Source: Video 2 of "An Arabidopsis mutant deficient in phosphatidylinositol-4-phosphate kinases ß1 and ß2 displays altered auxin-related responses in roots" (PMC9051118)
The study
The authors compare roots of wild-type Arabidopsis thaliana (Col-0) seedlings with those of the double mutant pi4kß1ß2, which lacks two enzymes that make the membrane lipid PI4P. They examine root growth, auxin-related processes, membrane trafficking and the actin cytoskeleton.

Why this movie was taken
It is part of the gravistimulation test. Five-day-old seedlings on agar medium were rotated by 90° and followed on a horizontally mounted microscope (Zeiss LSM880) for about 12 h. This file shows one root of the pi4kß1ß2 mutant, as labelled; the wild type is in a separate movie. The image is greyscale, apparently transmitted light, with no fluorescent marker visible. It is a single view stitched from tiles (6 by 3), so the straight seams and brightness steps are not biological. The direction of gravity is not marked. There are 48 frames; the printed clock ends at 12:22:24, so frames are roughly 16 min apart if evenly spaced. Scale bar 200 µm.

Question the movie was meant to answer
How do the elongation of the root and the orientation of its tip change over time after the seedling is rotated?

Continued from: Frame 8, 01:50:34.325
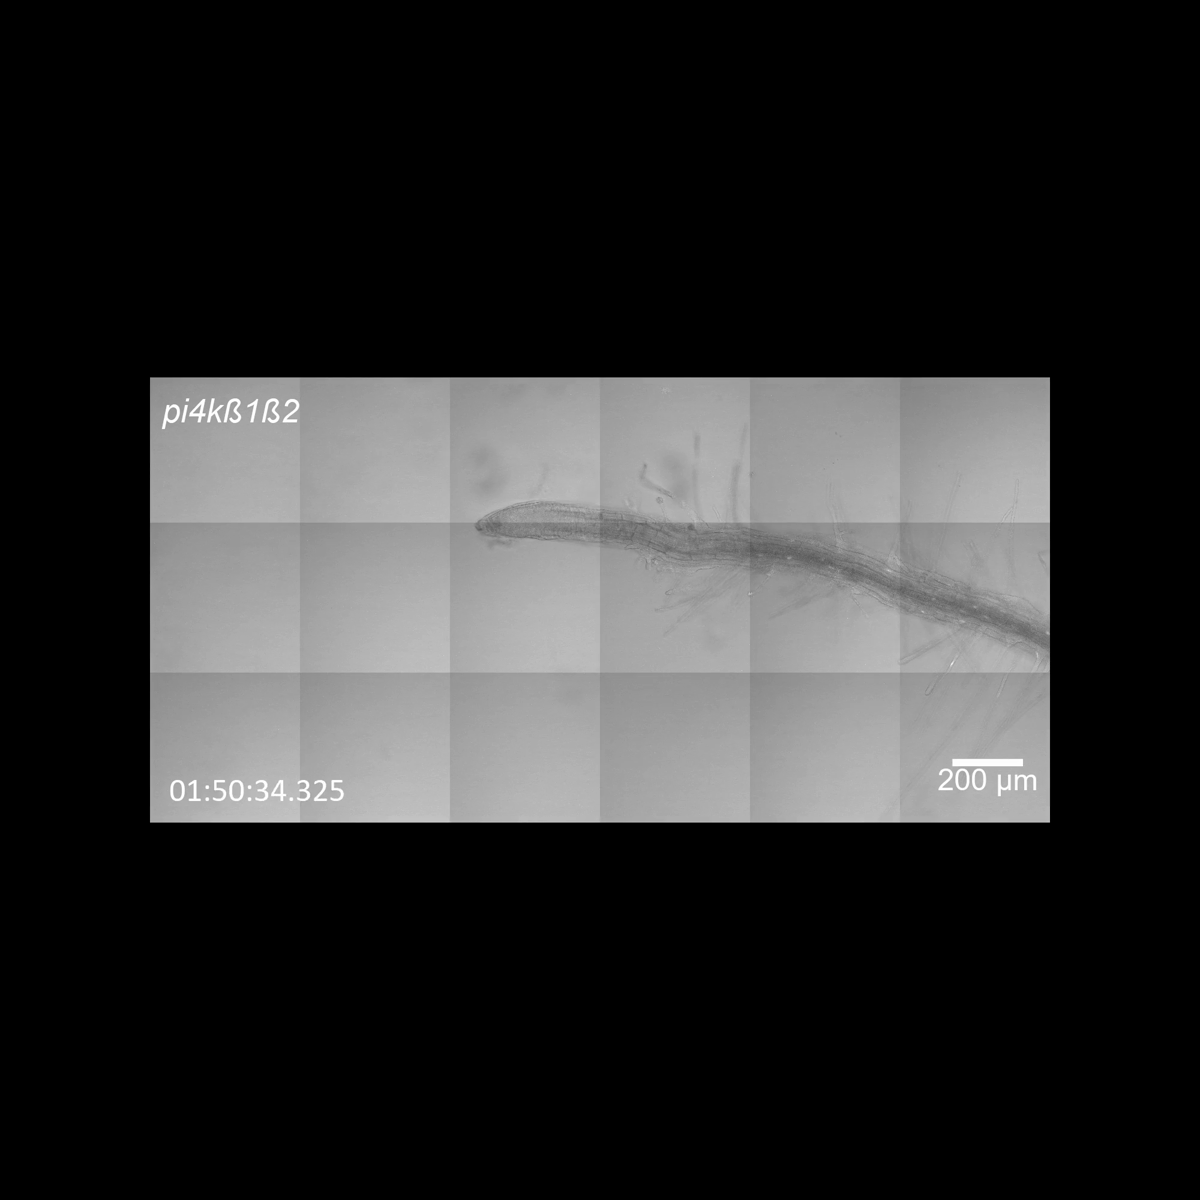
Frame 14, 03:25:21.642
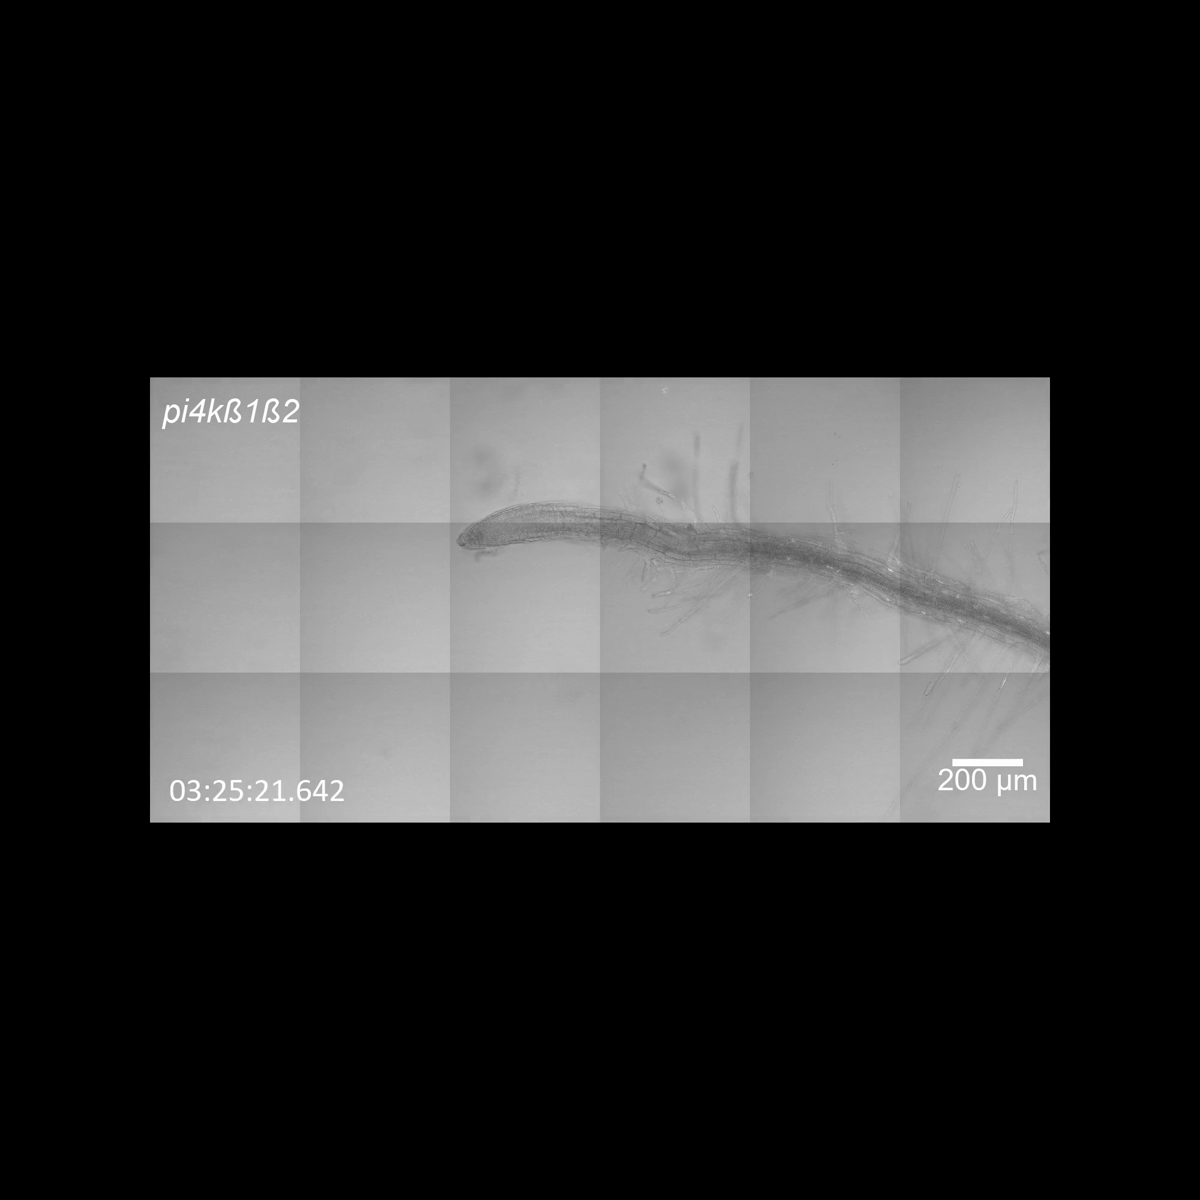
The root is now clearly bending: its apex has become a smooth arc toward the lower side of the view, while elongation continues near 40 µm per hour. Over 95 min the cap moves roughly 50 µm forward and 40 µm sideways, in small regular steps. Growth has therefore not stalled; more of it is being redirected by a sustained difference between the flanks.

The convex flank has probably elongated faster over the last few hundred micrometres, because the mature root and its older hairs stay in place. The fine strand on that flank travels even farther forward than the cap, as an attached structure would if the apex were rotating beneath it. These changes make simple settling of the root an unlikely explanation. Auxin enriched along the concave flank remains the likely cause, which would mean that this mutant can still sense gravity and respond. The broad, incomplete curve after nearly 3.5 h suggests a slow response, but the wild type is needed to judge that.

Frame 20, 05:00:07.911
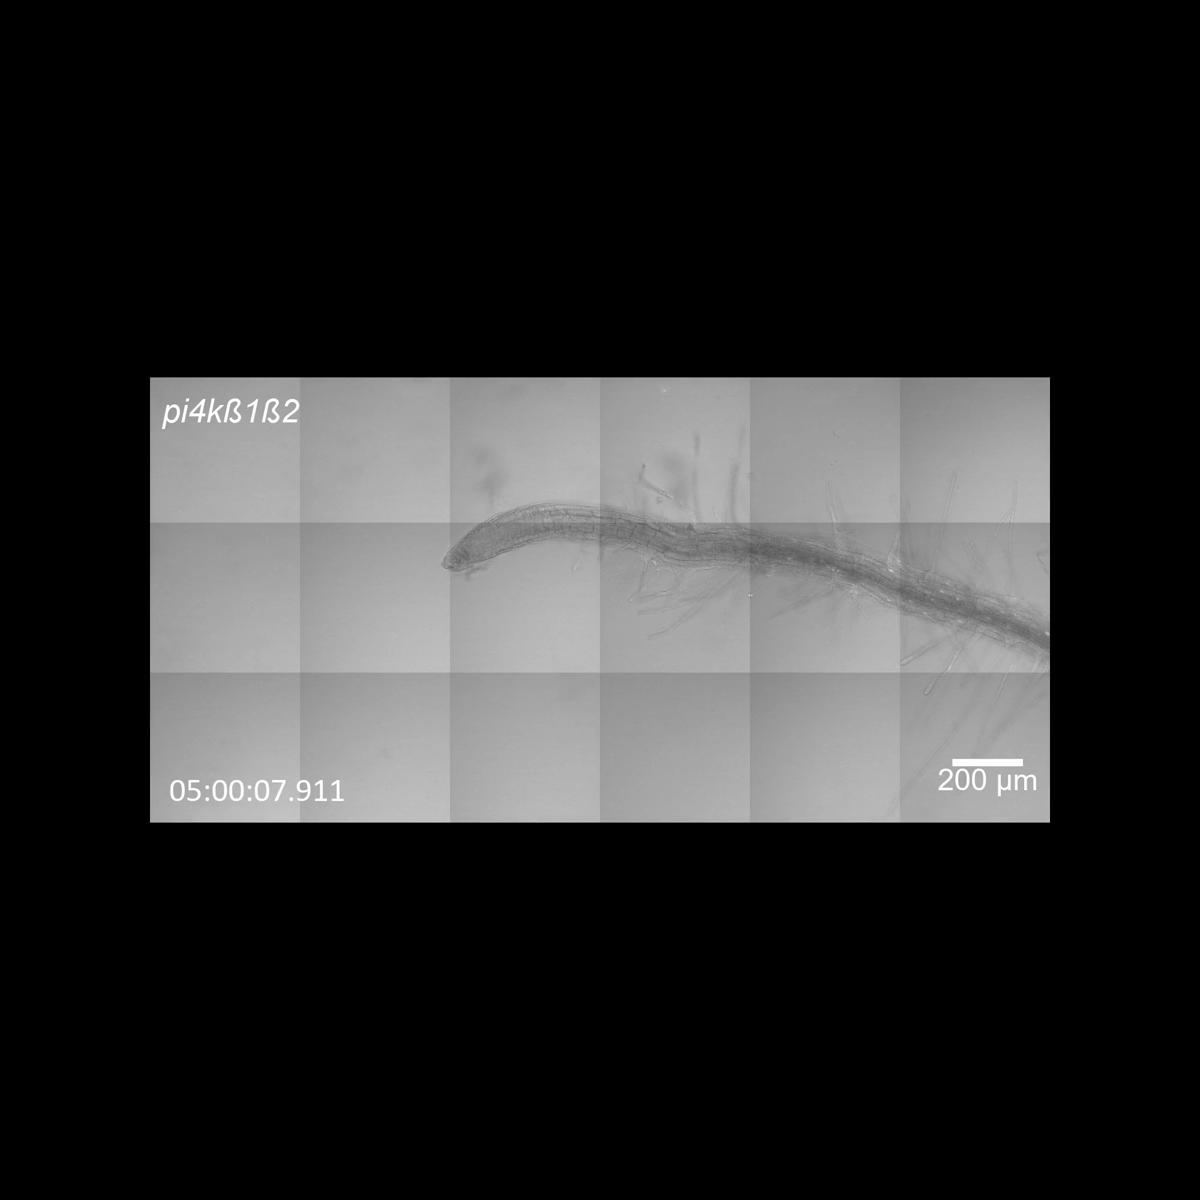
The root's bend is deepening: the apex has turned roughly another 10-15° toward the lower side of the view while still growing. Over 95 min the cap moves about 40 µm forward and 70 µm sideways, so sideways travel now exceeds forward travel. The path works out near 50 µm per hour, but part of that is the apex swinging, and the root's length along its own axis grows at about 40 µm per hour, as before. The steps are regular, with no pause or reversal.

The arc steepens while the kinked mature root behind it stays fixed, so cells on the convex flank must still be outgrowing those opposite. Auxin held on the concave side would probably explain this.

Epidermal cells also keep differentiating. Below the concave flank, a new root hair comes into focus, with its tip already about 80 µm clear of the root, so it probably arose out of the plane of focus. Young hairs farther back on that flank extend by tens of micrometres, while young hairs on the convex flank remain faintly visible. Auxin generally promotes hair outgrowth, but with hairs on both flanks they give no evidence of an auxin asymmetry. After five hours the turn is steady but incomplete.

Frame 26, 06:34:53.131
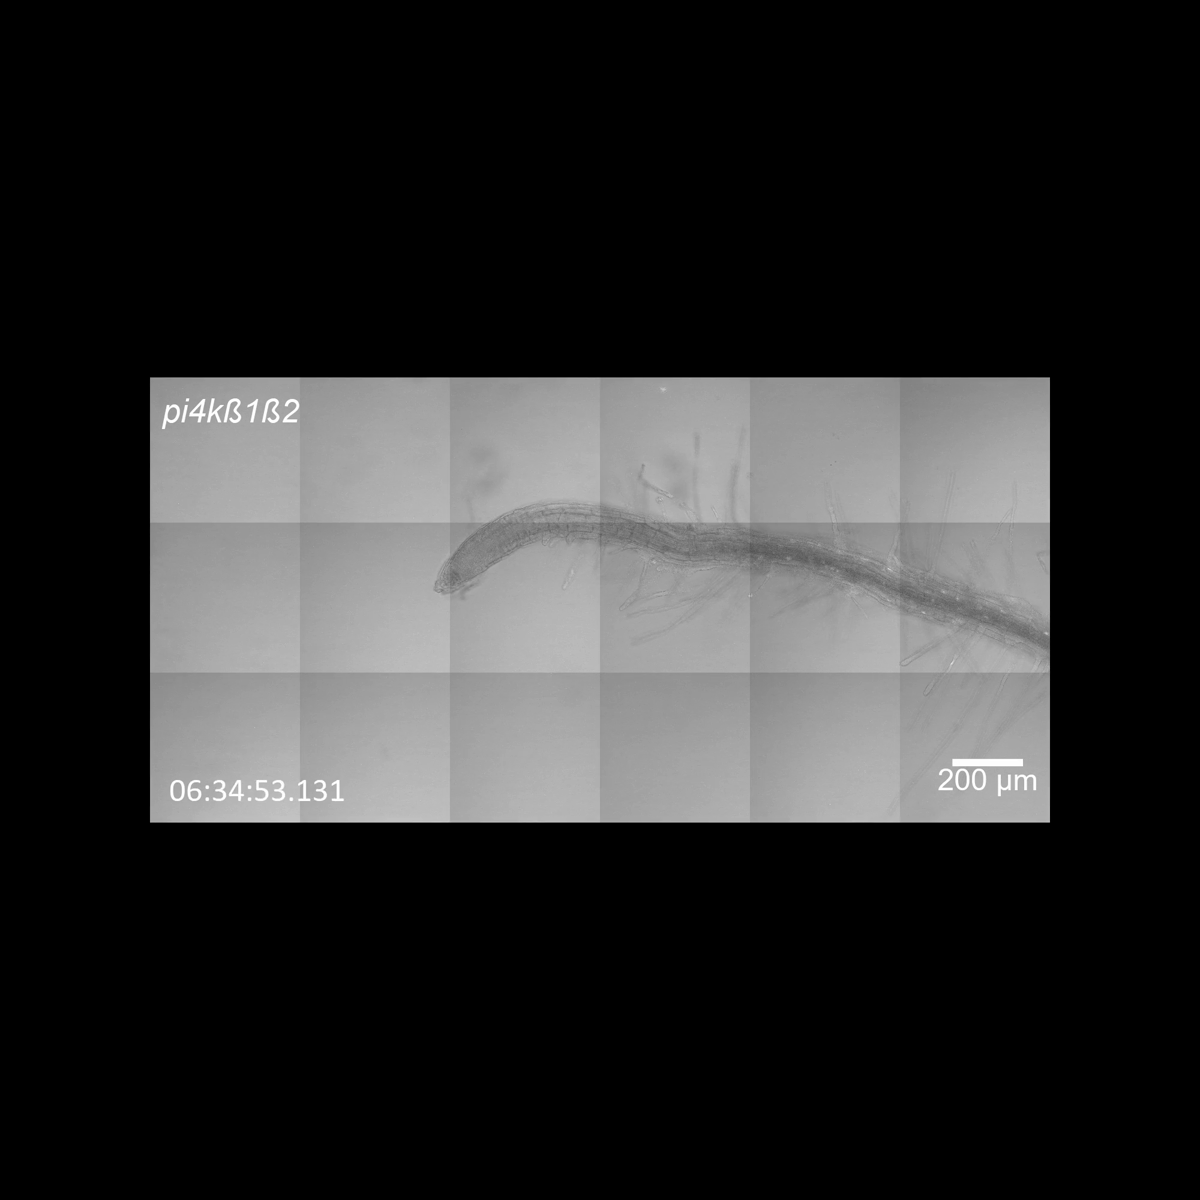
The root keeps turning as it grows, and most of its advance is now directed sideways. In 95 min the cap moves about 70 µm toward the lower side of the view but only about 20 µm along the original axis, while the apex turns by roughly another 10-15°. Its path is still about 45 µm per hour with no pause or reversal, so reorientation is not stopping growth, although the root's length along its own axis now grows slightly more slowly, near 35 µm per hour. The crest of the arc barely shifts, so the older part of the curve is probably becoming fixed as its cells finish elongating, with cells nearer the apex supplying the new turn.

Epidermal cells support this. From about 5:30 onward, three new hair bulges swell from the concave flank roughly 350 µm behind the tip, and hairs normally emerge as epidermal cells stop lengthening. The older young hair on that flank advances its tip by about 60 µm, and neighbouring young hairs also extend. In other work, PI4Kß1 acts with RabA4b in hair tip growth, and double mutants form abnormal root hairs (PMC10954597), so losing both enzymes clearly does not abolish tip growth here.

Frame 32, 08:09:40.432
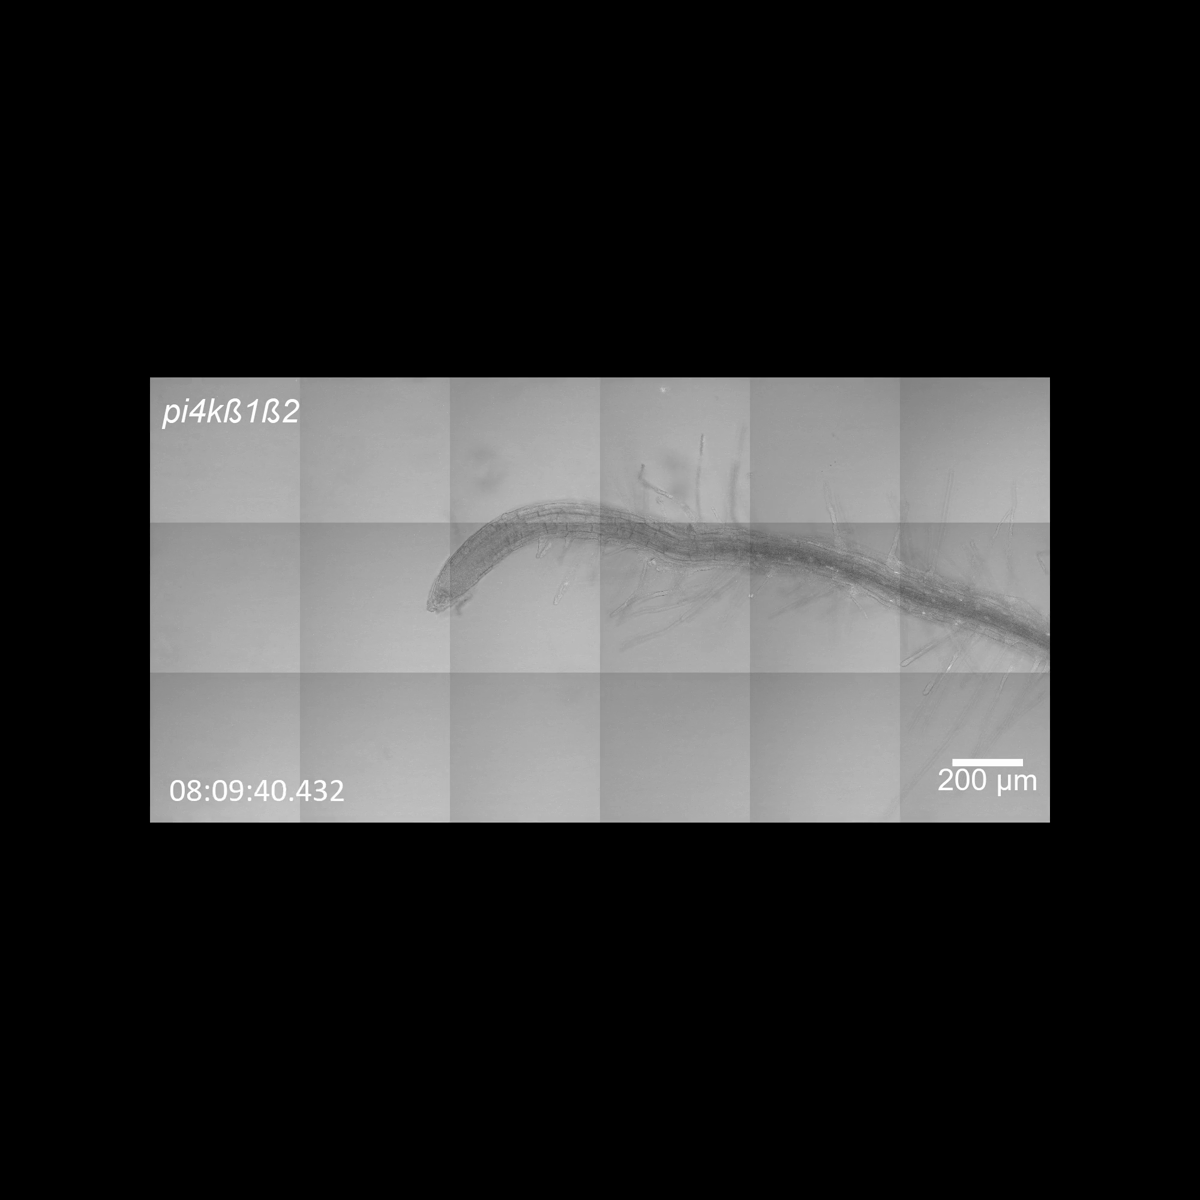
The root continues to bend and grow, but its turning is easing: the apex turns about another 7°, roughly half of what it managed in the previous 95 min. Over this interval the cap moves about 55 µm toward the lower side of the view and 20 µm along the original axis. The path comes to about 37 µm per hour, down from 45, but the root's length along its own axis grows at nearly the same rate as before, so most of that drop reflects a smaller sideways swing rather than slower elongation. As the apex approaches the direction of gravity, weaker stimulation would shrink the auxin difference, but with gravity unmarked this is a guess. The crest of the arc stays put, as expected if its cells have finished elongating.

The bulges on the concave flank lengthen into short hairs, and a fresh bulge appears on the convex flank about 350 µm behind the tip. Hair-forming cells are therefore differentiating on both sides, and their front keeps pace with the cap, so the growth zone stays short. The longer young hair on the concave flank extends by roughly 50 µm, showing that tip growth persists in the mutant.

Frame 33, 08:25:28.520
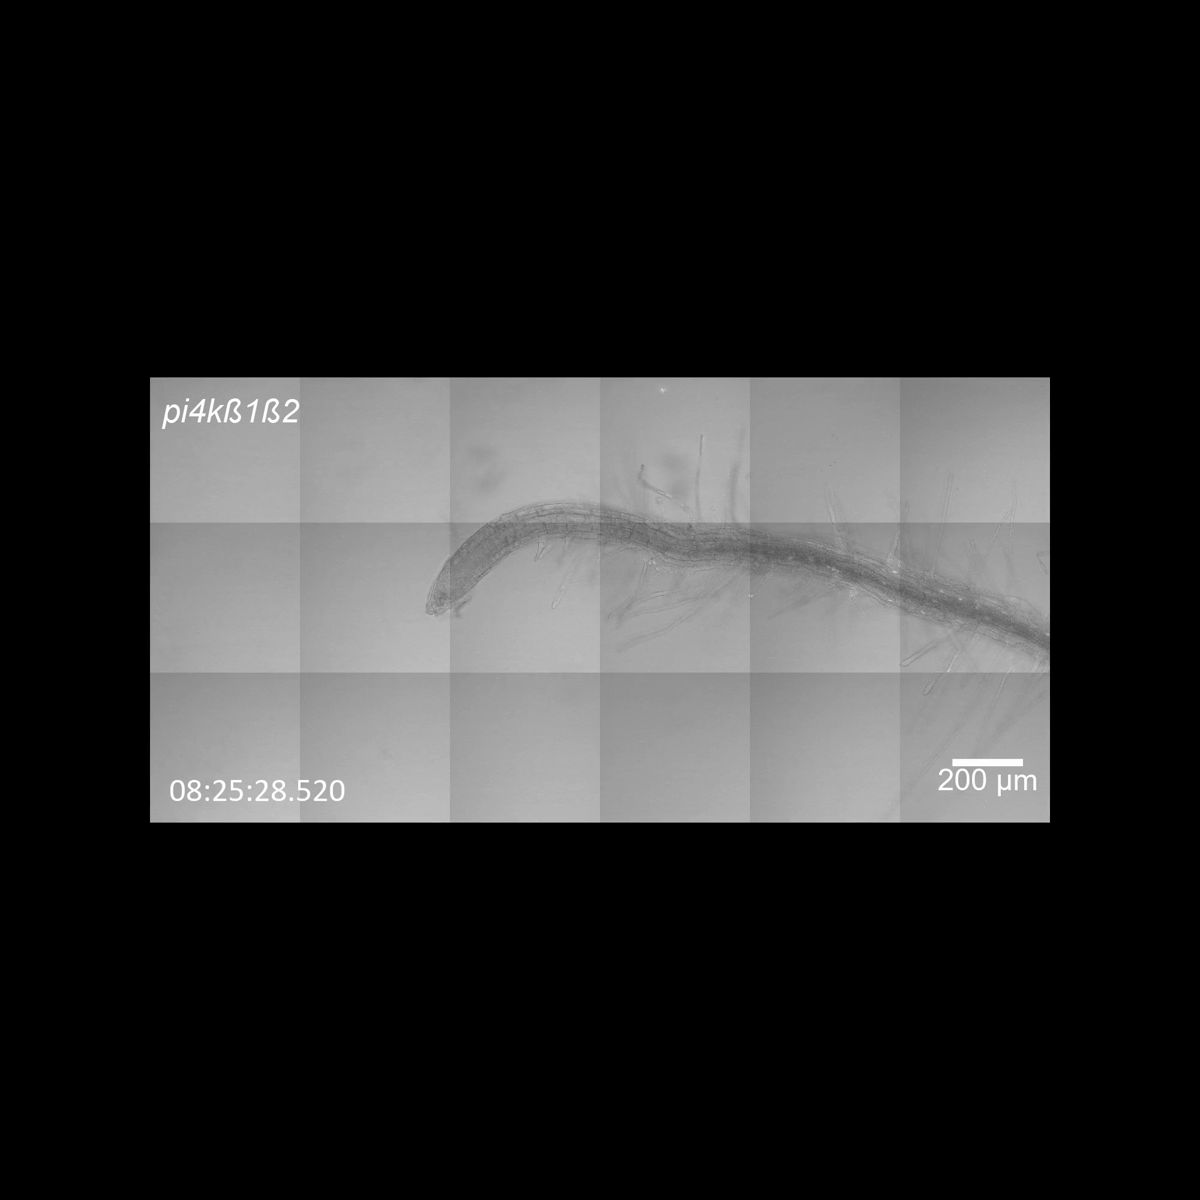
The root keeps growing slowly around its curve, with little further change in this single 16-min step. The cap advances roughly 10 µm, more toward the lower side of the view than along the original axis. That matches the recent pace of about 36-40 µm per hour, so elongation has neither stalled nor recovered. Any added rotation of the apex is within measurement error, so this step cannot test whether turning is really easing. The crest of the arc and the kinked mature root hold their positions, as expected if only cells nearer the apex are still expanding.

The longer young hair on the concave flank appears to extend by about 10 µm, in line with its earlier slow tip growth, while the newest hair changes too little to measure. The altered sharpness of the mature epidermis and stele is best read as a focus shift, not a change in those tissues.

